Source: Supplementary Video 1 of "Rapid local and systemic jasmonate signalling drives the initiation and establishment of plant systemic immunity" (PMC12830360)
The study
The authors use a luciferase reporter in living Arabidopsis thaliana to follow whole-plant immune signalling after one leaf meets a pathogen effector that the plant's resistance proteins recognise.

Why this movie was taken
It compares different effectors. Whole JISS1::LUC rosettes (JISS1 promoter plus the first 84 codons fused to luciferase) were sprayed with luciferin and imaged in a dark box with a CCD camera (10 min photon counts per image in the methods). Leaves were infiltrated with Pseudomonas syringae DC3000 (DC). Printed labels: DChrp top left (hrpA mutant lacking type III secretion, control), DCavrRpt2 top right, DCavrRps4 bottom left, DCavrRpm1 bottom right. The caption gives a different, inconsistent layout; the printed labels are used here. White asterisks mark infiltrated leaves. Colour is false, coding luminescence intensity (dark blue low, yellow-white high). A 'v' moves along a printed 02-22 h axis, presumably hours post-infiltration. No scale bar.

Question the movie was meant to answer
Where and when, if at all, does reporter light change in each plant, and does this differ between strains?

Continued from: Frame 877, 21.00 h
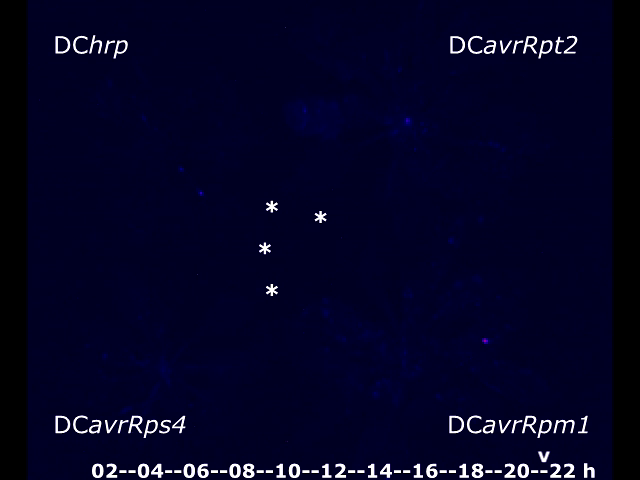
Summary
A leaf whose resistance proteins detect an effector can alert the rest of the rosette, probably through the vasculature. JISS1::LUC light reports where cells have recently expressed luciferase. All four plants began with patchy light that faded, including the effector-free DChrp plant, so this was probably stored luciferase or handling. The DCavrRpm1 infiltrated leaf lit its veins by 3.0 h. Its petiole then surged, and neighbouring midribs followed by 3.5 h, peaked around 4.1-4.6 h and were faint by 6.4 h. A patchier phase in other petioles and midribs began near 6.5 h, with one late leaf surging from about 10.5 h. Around 9.6-11 h the infiltrated petioles of the other three plants, DChrp included, all brightened; only in the DCavrRps4 plant did this escalate, saturating by 10.8 h, spreading to several leaves from about 11 h and declining after about 13-14 h. The DCavrRpt2 plant responded from about 13.1 h, spread light from midrib into blade until about 16 h, and was nearly dark by 20.4 h. Each effector plant thus produced a transient, leaf-selective systemic response, consistent with a shared programme started at different times.

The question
The movie answers this partly. It clearly shows reporter light changing in untreated leaves of all three effector plants, in the printed order DCavrRpm1 (3.47 h), DCavrRps4 (about 11-12 h) and DCavrRpt2 (about 13.9 h; strong at 14.71 h). Light centres on petioles and midribs, then reaches side veins or blades in some leaves. DChrp shows no systemic response, only a faint line in its infiltrated leaf around 9.8-12 h, so systemic activation is associated with effector delivery. The order of the two slow strains is not secure. The printed labels and the caption disagree, and the hypersensitive response to AvrRpt2 precedes that to AvrRps4 both in other work (PMC4699783) and in the study's biophoton movie (about 10 h against 14-15 h). The DCavrRps4 and DCavrRpt2 labels may be exchanged, so receptor-specific reasons for their timing should wait. There is also one plant per strain and no pre-infiltration frame, and saturation and possible luciferin limits prevent firm comparison of strength.

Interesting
1. Veins lead blades. In the strongest DCavrRpt2 neighbour, the midrib brightens before the blade and later falls faster. The study's JISS1-GFP imaging shows expression mainly in the central vein and epidermis, so the later blade light may come from epidermal cells that receive a signal later or respond more slowly. I am fairly confident of the order of onset in this leaf, less of its cause; saturation hides the start of the midrib's decline, and one DCavrRps4 leaf dims in the reverse order. Cell-resolved JISS1 imaging over time with controlled luciferin supply would test it.

2. The DCavrRpm1 plant responds again. Petioles and midribs, including one on the far side, light from about 6.5 to 8.9 h after the first pulse. This could be secondary signalling or leaf-specific timing. Confidence is moderate, as leaf movement may expose petioles. Replicates mapped by leaf age, with the infiltrated leaf removed after the first pulse, would help.

3. Responding neighbours outshine infiltrated blades. In the DCavrRps4 and DCavrRpt2 plants the infiltrated petiole lights without a comparable blade network, and the DCavrRpm1 infiltrated blade fades from about 3.6 h. Effectors or dying cells might suppress blade expression; in the biophoton movie DCavrRpm1 leaves emit mostly between 2.3 and 5 h, so cell death could be under way by then. Confidence is low; measuring JISS1 transcript, cell death and luciferin access locally would test it.

